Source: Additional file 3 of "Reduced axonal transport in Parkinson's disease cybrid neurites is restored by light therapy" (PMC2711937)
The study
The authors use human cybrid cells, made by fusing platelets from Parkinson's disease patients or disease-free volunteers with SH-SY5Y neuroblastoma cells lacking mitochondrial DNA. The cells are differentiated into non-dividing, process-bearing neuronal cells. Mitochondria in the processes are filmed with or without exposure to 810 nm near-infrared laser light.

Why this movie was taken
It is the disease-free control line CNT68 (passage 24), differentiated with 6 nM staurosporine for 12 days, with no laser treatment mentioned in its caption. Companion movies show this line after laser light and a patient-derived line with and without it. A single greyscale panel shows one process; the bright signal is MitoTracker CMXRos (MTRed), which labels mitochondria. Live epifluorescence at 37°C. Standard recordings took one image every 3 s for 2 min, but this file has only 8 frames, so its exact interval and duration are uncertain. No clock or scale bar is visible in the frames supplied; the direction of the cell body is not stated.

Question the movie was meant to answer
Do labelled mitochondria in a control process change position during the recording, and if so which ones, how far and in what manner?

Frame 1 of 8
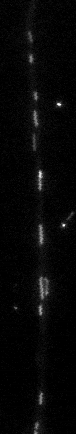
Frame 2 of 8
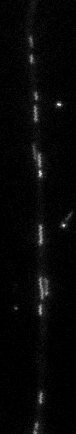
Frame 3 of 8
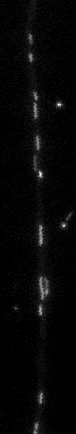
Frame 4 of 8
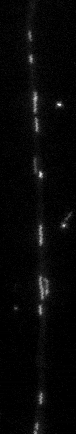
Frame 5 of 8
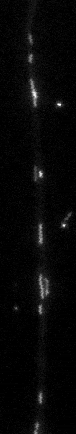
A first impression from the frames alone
Creeping mitochondrion appears to switch to fast travel when the runner catches it and it passes its parked neighbour. Seen: in frames 1-4 the long rod creeps about a third of its length or less per interval while the runner covers about its own length or more. Between frames 4 and 5 the front of the group jumps about one rod length. If order was kept, the long rod sped up several-fold to roughly the runner's pace, just as the runner arrived and as it cleared its neighbour. If the runner overtook instead, it must have doubled its otherwise steady step. Inference: the slow creep could be a mitochondrion pulled against a tether or a partly blocked track and then freed. The runner's motors could have added force, or a local calcium fall could have released both. The notes rule out pushing for the early creep, but they do not single out this change of pace.

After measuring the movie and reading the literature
Slow mitochondrion dashes as faster one catches it
In one film of a nerve-like cell process, a slowly creeping mitochondrion moved 3–4 times faster for about six seconds as a faster one caught up with it, then almost stopped and was overtaken; this single event is most simply ordinary stop-and-go movement, and no cause was tested.

The tests that would show a cause cannot be run on this film (single labelling, faster frames, matrix exchange, calcium), and the one statistical test of the link to the runner came out against it.

The change of pace itself is real, in one mitochondrion of one movie. The long rod L creeps 5.1, 2.8 and 5.3 px per 3 s, moves 18.3 and 18.6 px in the next two intervals, then 1.9 and 3.1 px. The runner R advances 17.5-25.4 px throughout. Debris is steady and Figure 1 prints a 3 s interval.

The first reader could not say whether the order was kept. L is about 2 px longer than R. The leading rod is the longer in frames 5 and 6 and the shorter in frame 8, so R probably overtook between frames 6 and 7. The same order gives the steadiest runner of 16 possibilities and fits the authors' arrowhead. Frame 7 is contradictory: the fixed-length 2D fit favours the swap, the free-length and 1D fits do not. L's later stop depends on this order. The speed-up does not: in 16 of 16 assignments L covers 27-37 px over frames 4-6, against 8 px in the two intervals before. The proposed refutation, that L merely kept creeping, fails.

Was R the cause? The dash begins in the interval in which R closes the last 4.4 px. But overlap continues through frame 7 (2.8, 5.4, 3.9 px), and L is nearly still from frame 6 to 7. L is fast in 2 of 4 intervals that include overlap and 0 of 3 that do not, permutation p = 0.26. With seven intervals this test has little power. Of 6 parked mitochondria measured before and after a runner passed, none was carried forward beyond 2 px, and one in S4 moved 5 px the opposite way. A mitochondrion in S2 jumps from 1.5 to 47.5 px with no runner arriving; jumps of at least 12 px make up 4 of 33 other step comparisons. No other movie repeats the event (0 of 3).

I therefore favour ordinary saltatory movement, which the paper states, at about 67%; brief coupling to R about 18%; release from a tether or neighbour about 10%. The tether, added-force and calcium ideas are untested.

The source shows these frames but leaves L unmarked, and the passages read do not discuss encounters. The nearest paper opened describes tandem and collective movement of other cargos; a closer kiss-and-run paper could not be opened. What remains is a single measured catch-up of a known kind.

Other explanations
1. Brief coupling of L to R (tow or membrane contact), about 18%. For: the onset coincides with R's arrival and L's steps (18.3, 18.6) approach R's (25.4, 21.3). Against: overlap grows, so no rigid link; L stops while still overlapped; R does not slow; permutation p = 0.26; 0 of 6 parked organelles carried.
2. L freed from a tether or from its parked neighbour, independently of R, about 10%. For: three other upward jumps also start beside parked organelles (S2 box, S4 runner, faint one). Against: L crept at 3-5 px before its leading end reached the neighbour at row 96 (gaps 10.3, 5.2, 2.4 px), and parked organelles are everywhere. No tether can be seen.
3. Shared calcium fall or other signal, about 3%. Against: R shows no clear change of pace and parked neighbours do not start moving; calcium not imaged.
4. Identity error explaining the speed-up, under 2%: excluded by all 16 assignments. Identity error affecting only the later stop: perhaps 10%, overlapping with the explanations above.
5. Drift or uneven interval, under 2%: static debris, steady R and printed stamps.

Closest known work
PMC2711937 (source, opened): same frames and saltatory movement stated. New here: the pace of L, its timing against R, and the overtaking order.
PMC10645962 (nearest paper opened, passages): cargos in a crowded cell jam, then move in tandem or collectively, one passively trailing another. Same: one cargo apparently carried by another. Differs: unlabelled vesicle-like cargos at 50 Hz with visible persistent pairs; here two mitochondria, no demonstrated link.
PMC4705540 (opened, passages): 8 of 35 fusion/fission events in fly axons were between two moving mitochondria. Differs: concerns size and distribution, not speed on contact in the passages read.
PMC9626967 (opened, passages): cites Liu 2009 kiss-and-run; that paper (PMC2771091) could not be opened, so prior reporting cannot be excluded.
PMC6823667 (opened, passages): crowding, stalls and track switching. PMC13131547 (opened, passages): model of jams from opposing mitochondria. PMC5084152 (opened, passages): transient velocity states of axonal mitochondria.
What is left as new: one measured same-direction catch-up with a change of pace, cause unknown.

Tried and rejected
My own earlier reading that L is fast only while overlapped: not upheld, because 2 of the 4 intervals with overlap are slow. 1D fits in blended frames gave undefined errors and a poor frame 8, so 2D fits were added. Brightness as an identity tag: too similar. Drift and repeated frames: excluded. S1 mover: half-max tracking unreliable; only its leading edge was read. Physical units not used, as the scale bar was not calibrated. Tests that cannot be run here: singly labelled mitochondria, faster frames, matrix exchange for fusion, calcium imaging.

